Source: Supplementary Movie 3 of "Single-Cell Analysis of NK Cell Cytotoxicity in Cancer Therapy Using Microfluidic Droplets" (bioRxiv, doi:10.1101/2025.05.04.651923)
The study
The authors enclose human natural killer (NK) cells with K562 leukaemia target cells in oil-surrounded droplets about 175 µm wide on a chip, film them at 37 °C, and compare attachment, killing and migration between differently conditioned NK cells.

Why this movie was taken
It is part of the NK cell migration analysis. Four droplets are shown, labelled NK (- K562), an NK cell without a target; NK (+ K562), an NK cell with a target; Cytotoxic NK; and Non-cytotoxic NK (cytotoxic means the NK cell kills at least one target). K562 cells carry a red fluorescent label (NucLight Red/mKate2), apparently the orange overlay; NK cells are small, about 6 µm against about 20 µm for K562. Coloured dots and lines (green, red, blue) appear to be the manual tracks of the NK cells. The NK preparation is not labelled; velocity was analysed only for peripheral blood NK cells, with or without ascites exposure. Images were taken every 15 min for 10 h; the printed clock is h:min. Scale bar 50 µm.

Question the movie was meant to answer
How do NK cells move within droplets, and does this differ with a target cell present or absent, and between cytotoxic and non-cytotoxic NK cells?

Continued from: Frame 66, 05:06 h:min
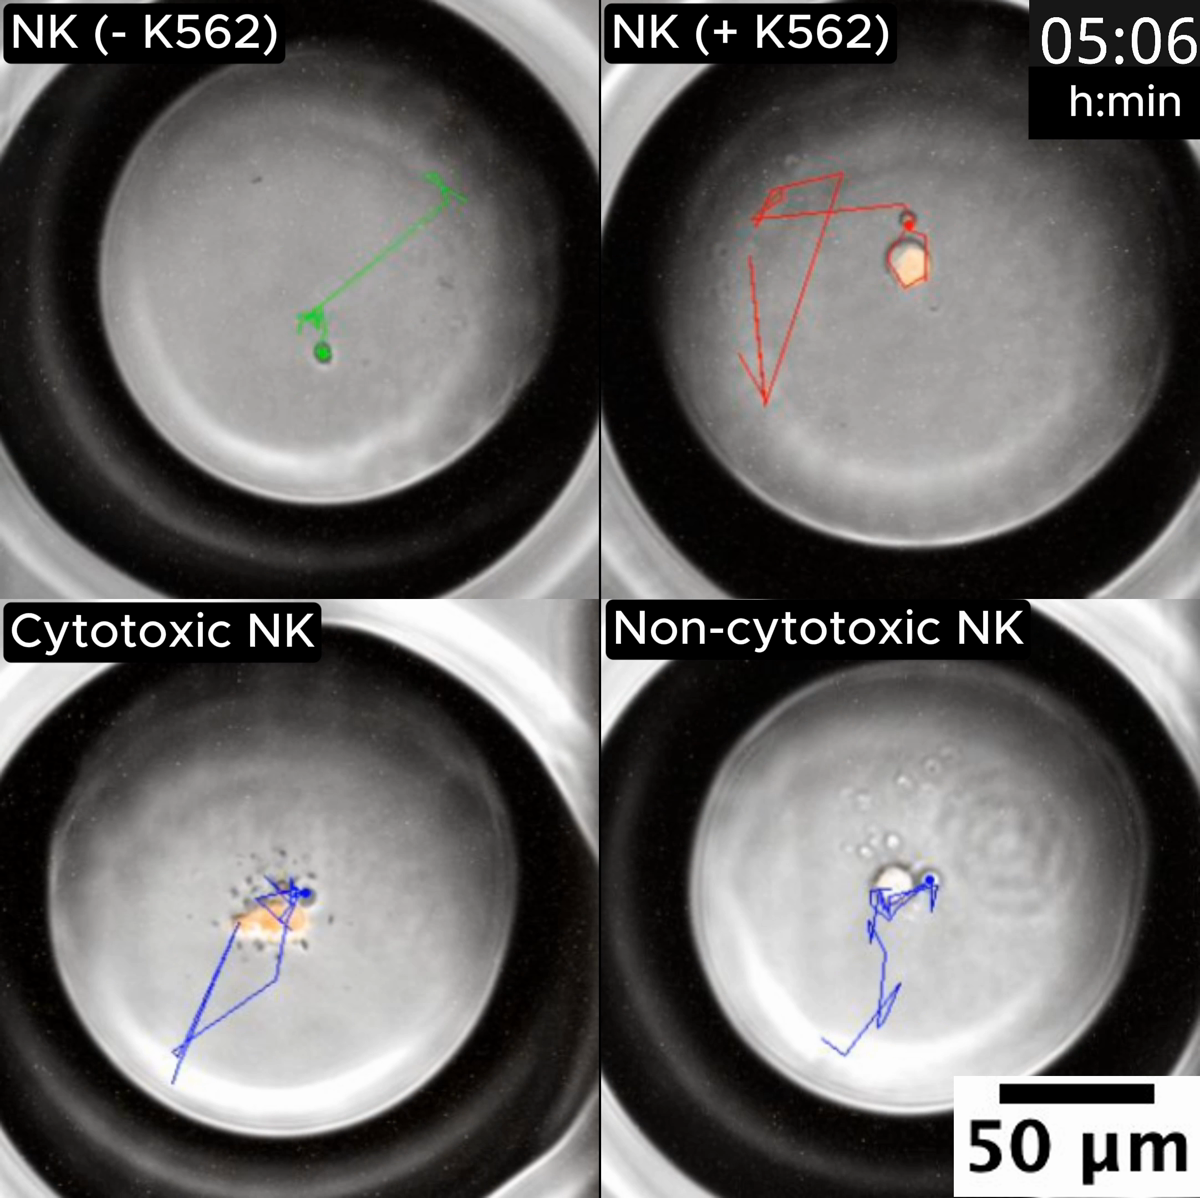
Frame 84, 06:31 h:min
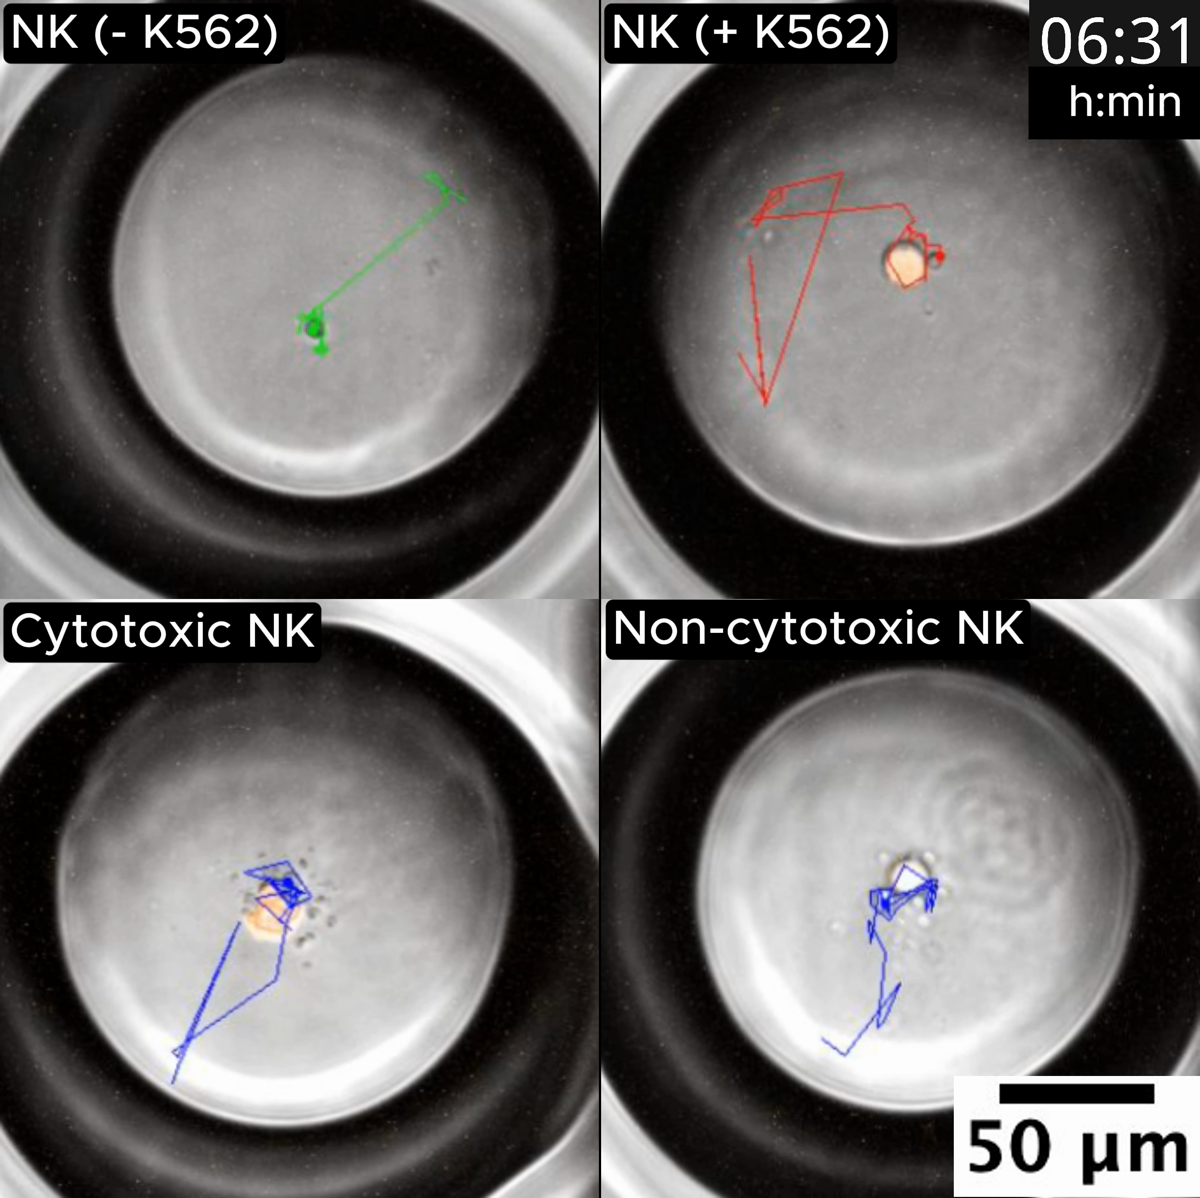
The cytotoxic droplet's NK cell keeps changing place on a target that is probably dying. By 05:20 it has moved about 22 µm across the ragged K562 cell, but the elongated target turns by about a quarter turn and the dark fragments sweep round to its other side in the same step, so much of the jump is probably the whole group tumbling. The NK cell comes back in two steps by 05:49, then goes on shifting roughly 7–13 µm per image while the target itself is displaced and returns. Detachment and re-contact cannot be told from being carried. By 06:31 the target has gathered into a smaller, more compact body that is still uneven and mKate2-positive, as in apoptotic shrinkage, though a deformed cell pulling itself together would look similar.

In NK (+ K562), the NK cell creeps about 14 µm along the target's margin. The target stays round and labelled, so this contact still yields no evident kill.

The non-cytotoxic target also stays round. Its NK cell lingers alongside, then passes to one side of it by 06:17 and to the opposite side by 06:31. The small bodies flip sides with it, suggesting passive carriage; they also resemble an NK cell, making its tracked identity less certain.

The lone NK cell stays nearly still until 06:17, then moves about 9 µm back toward its earlier position, showing little net search.

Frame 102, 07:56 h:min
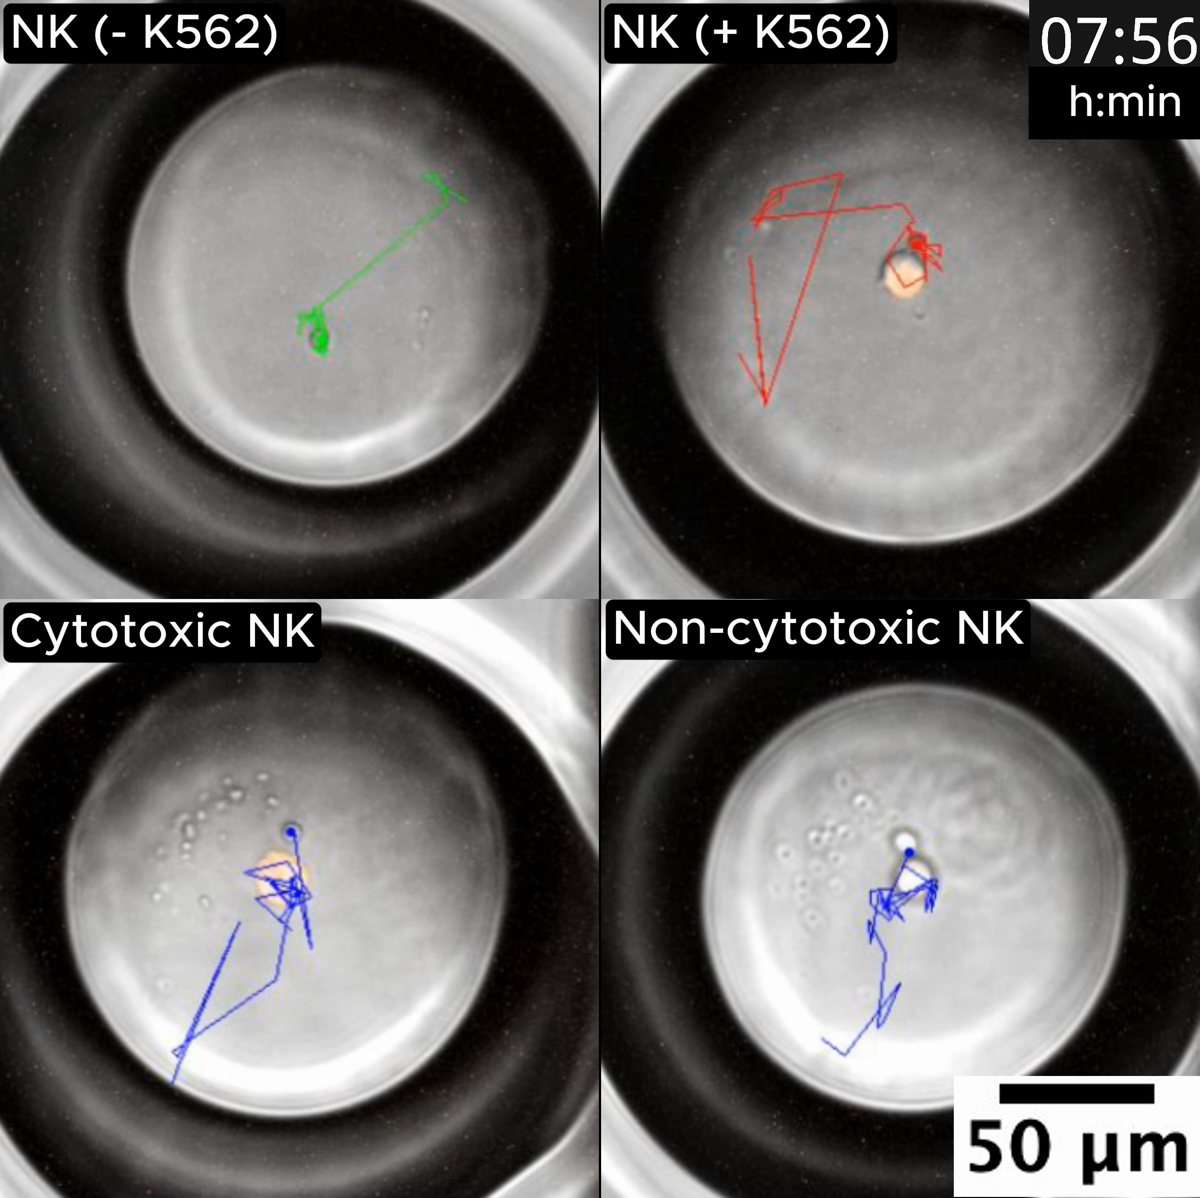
The cytotoxic droplet's K562 cell is rounding up, and its NK cell has come off it, probably pulled away by fluid motion. By 07:14 the target is a mottled, scalloped disc and by 07:56 it is smooth, round and paler, about 18 µm across, with mKate2 over nearly all of its outline. That is either a blebbed cell entering a late stage of death or a deformed cell recovering its shape. At 07:14 the NK cell lies beside it, both having been displaced; by 07:28 the NK cell has moved about 38 µm to another side and sits 3–4 µm clear through 07:56. The target shifts back about 20 µm in that step, and the small bodies in both the cytotoxic and non-cytotoxic droplets are swept aside at the same time. Release after a lethal hit would fit, yet a sweep shared by two separate droplets is poor evidence of crawling.

The non-cytotoxic NK cell passes from one side of its target to the other in the same sweep, then stays against it while most small bodies are carried off. That suggests adhesion, making the tracked identity more credible. The target remains round.

In NK (+ K562), the NK cell creeps about 8 µm and ends beside an unlabelled cap of the round target. The earlier cap disappeared, so this one again suggests rotation or a displaced nucleus, not death. The lone NK cell only wavers locally.

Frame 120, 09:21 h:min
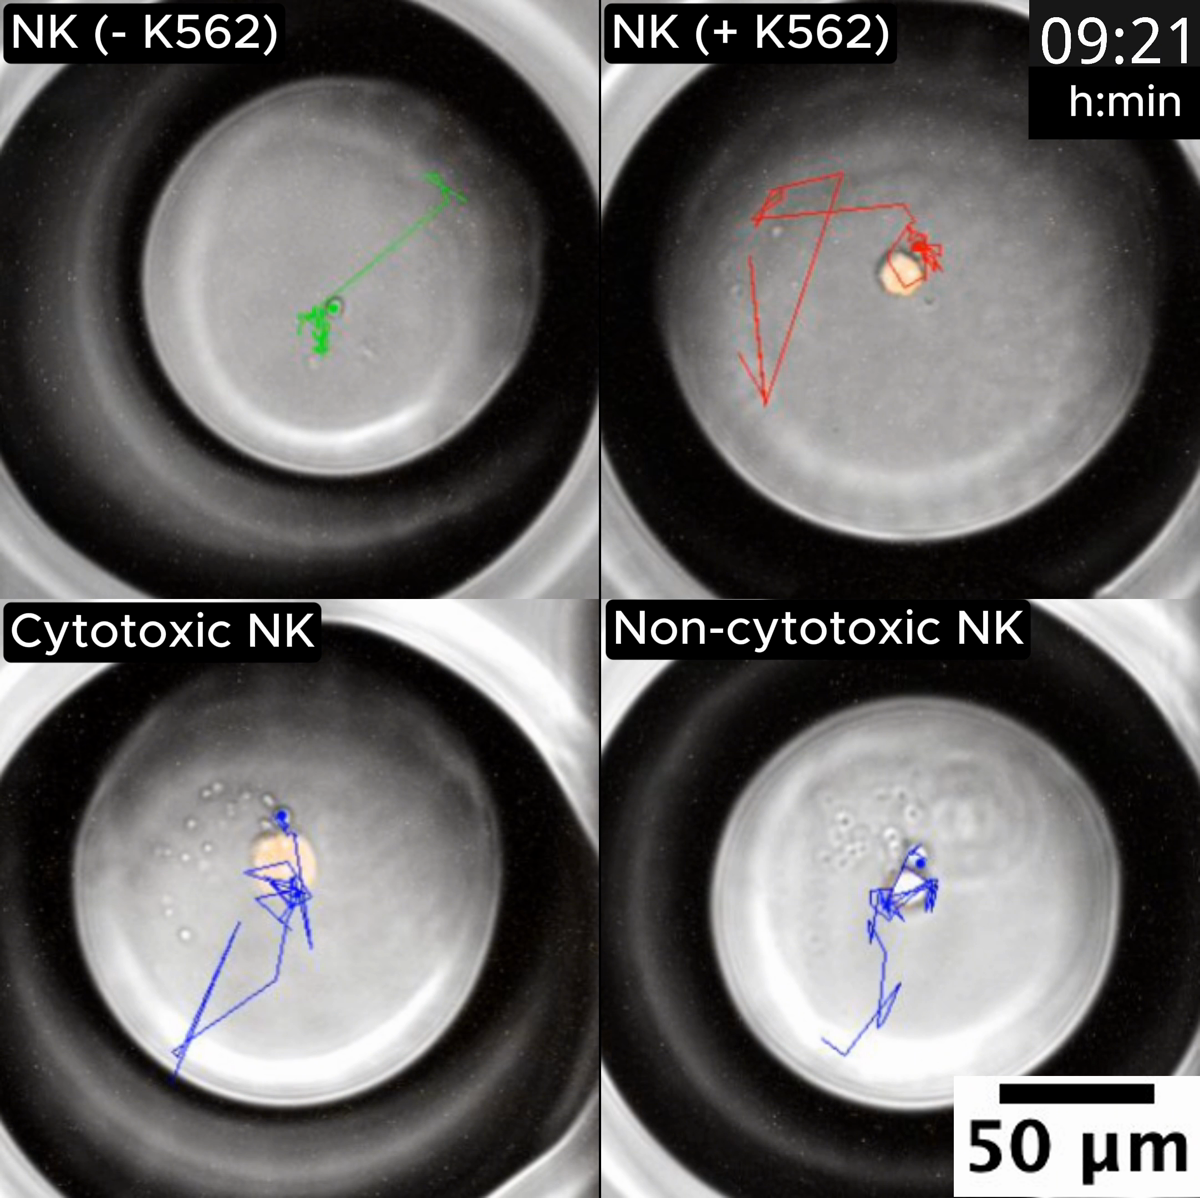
The cytotoxic droplet's K562 cell swells. Already smooth and round at 07:56 and about 18 µm wide, it reaches about 22 µm by 08:39, wider than at the start, with pale mKate2 spread across its whole outline instead of leaving an unlabelled cap. Water entry through a failing membrane, with nuclear label escaping into the cell body, would produce this; in other NK work, blebbing or swelling is scored as target death (PMC3945532). The droplet is losing water, which should shrink an intact cell, so swelling argues for membrane failure. A change of height in focus, or recovery with spreading, remains possible, and the retained label argues against complete rupture. The NK cell shifts only about 6 µm; its gap closes by 08:11 largely because the target moves and expands toward it, so their separation was not lasting release.

In NK (+ K562), the NK cell wavers along the same margin while the target's unlabelled cap comes and goes, supporting reversible rotation or nuclear displacement. The non-cytotoxic NK cell also stays attached, moving a few micrometres. Its target stays round; transmitted-light glare hides most of its label, but a trace persists at the rim, so the dimness is no sign of death.

The lone NK cell dithers, ending about 11 µm away after its clearest step near 09:21. Debris travels farther in another direction, favouring local crawling. Three droplets are shrinking slowly, probably through water loss, while NK (+ K562) hardly changes.

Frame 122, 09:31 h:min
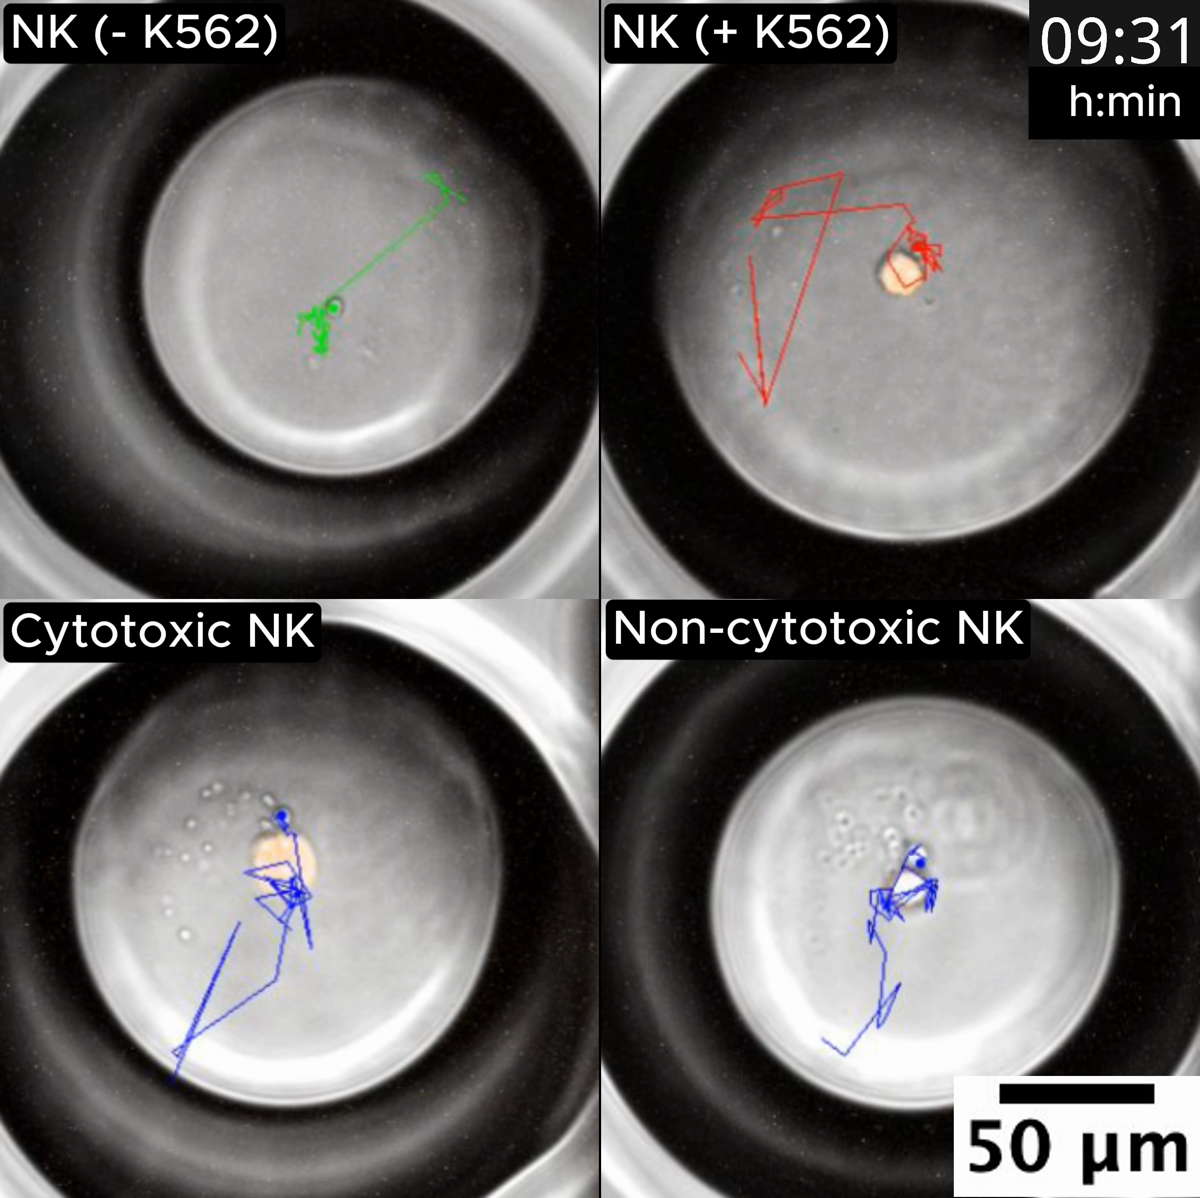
No cell visibly changes over these ten minutes. All four NK cells, their targets and even the drifting debris keep the same positions and shapes. The interval is shorter than the 15 min between images, so this is probably one image held while the clock runs on, and the stillness says nothing about NK arrest or synapse stability.

The state at 09:21 therefore stands. The cytotoxic NK cell still touches a broad, pale but mKate2-positive K562 cell, so neither secondary necrosis nor recovery is settled. The NK (+ K562) and non-cytotoxic NK cells remain against their targets, while the lone NK cell stays near the middle of its droplet. In this one example per condition, NK cells with a target end up confined around it, but the lone cell also mostly dithers locally. Contact alone therefore does not separate killer from non-killer, and the large jumps, partly passive, would inflate any velocity comparison.

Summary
Each droplet confines one NK cell, so contact with a target depends on crawling, settling and fluid motion together. At 00:00 one NK cell already lay against its K562 target and two were 30–40 µm away. Early contacts broke and re-formed, partly because targets themselves were moved; around 01:06 NK cells in three separate droplets jumped in the same step, so a shared disturbance carried them. In the cytotoxic droplet the NK cell moved onto its target by 02:16. The target was lobed by 02:45, did not round up again, was flattened and ragged by 05:06, gathered into a compact body by 06:31, was smooth and round by 07:56 and swelled to about 22 µm by 08:39, pale but still mKate2-positive. The kill is therefore likely but undated. A sweep shared by two droplets separated the pair at 07:28; contact was back by 08:11. In NK (+ K562), the NK cell reached its target around 02:31 and circled its surface by 05:06, while the target stayed compact. The non-cytotoxic NK cell stayed near or against a round target. The lone NK cell jumped about 60 µm early, then mostly wavered locally.

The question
Partly. The NK (+ K562) cell moves about 26 µm per image on average before 02:21 and about 6 µm once attached, roughly 1.7 against 0.4 µm/min, matching the slowing after attachment that the authors describe. It keeps shifting along the target's margin (02:45, 05:06, 09:31). The lone cell also falls to about 5 µm per image after its jump, so low movement alone does not show target-induced arrest, and the early steps include passive carriage. The killer and non-killer show no distinctive movement: both stay near their targets for hours and shift in steps of roughly 7–10 µm. What differs is the target's shape, ragged against round (05:06). One cell per condition, sampling every 15 min, shared drift and uncertain identity of the non-cytotoxic NK cell prevent a firm speed comparison. Separation around 07:28 is not clear evidence of release after killing.

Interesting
First, the droplets lose water unequally. The lone cell's lit droplet outline narrows by about a fifth, which for a sphere would mean losing about half its volume; the non-cytotoxic droplet narrows by about 17%, the cytotoxic by about 10%, and NK (+ K562) by only about 4%. Rising osmolarity could slow NK cells and stress targets, yet the NK (+ K562) cell slowed in a droplet that hardly shrank, so water loss is not needed to explain slowing. I am confident of the ranking, less of the volumes, because optics affect the rim. A dye of known concentration would test it.

Second, the cytotoxic droplet's target is ragged, then round, then swollen. Secondary necrosis after apoptosis fits best, since it swelled while its medium should have been concentrating, and killed lymphoid targets swell in the same way (PMC9043813). Against it, that work saw fluorescence drop suddenly, and in this paper's companion killing movie three of four exNK targets lose their label within about three hours, whereas this one keeps it. Recovery from sublethal damage stays open. My confidence is moderate. Caspase-3 and membrane-integrity dyes, with imaging every minute, would decide.

Third, an unlabelled cap in a round K562 cell is not a sign of attack. It appears in NK (+ K562) at 00:56, with the tracked NK cell about 36 µm away, and comes and goes for hours, probably as an off-centre nucleus turns in and out of view. The non-cytotoxic target is no smaller than the NK (+ K562) target and its dim label is mainly glare, so nothing shows it was unhealthy. About 75% of resting NK cells fail to kill K562 in microwells (PMC4820656), so non-killing is unremarkable. Staining NK degranulation with CD107a would show whether this NK cell attacked at all.

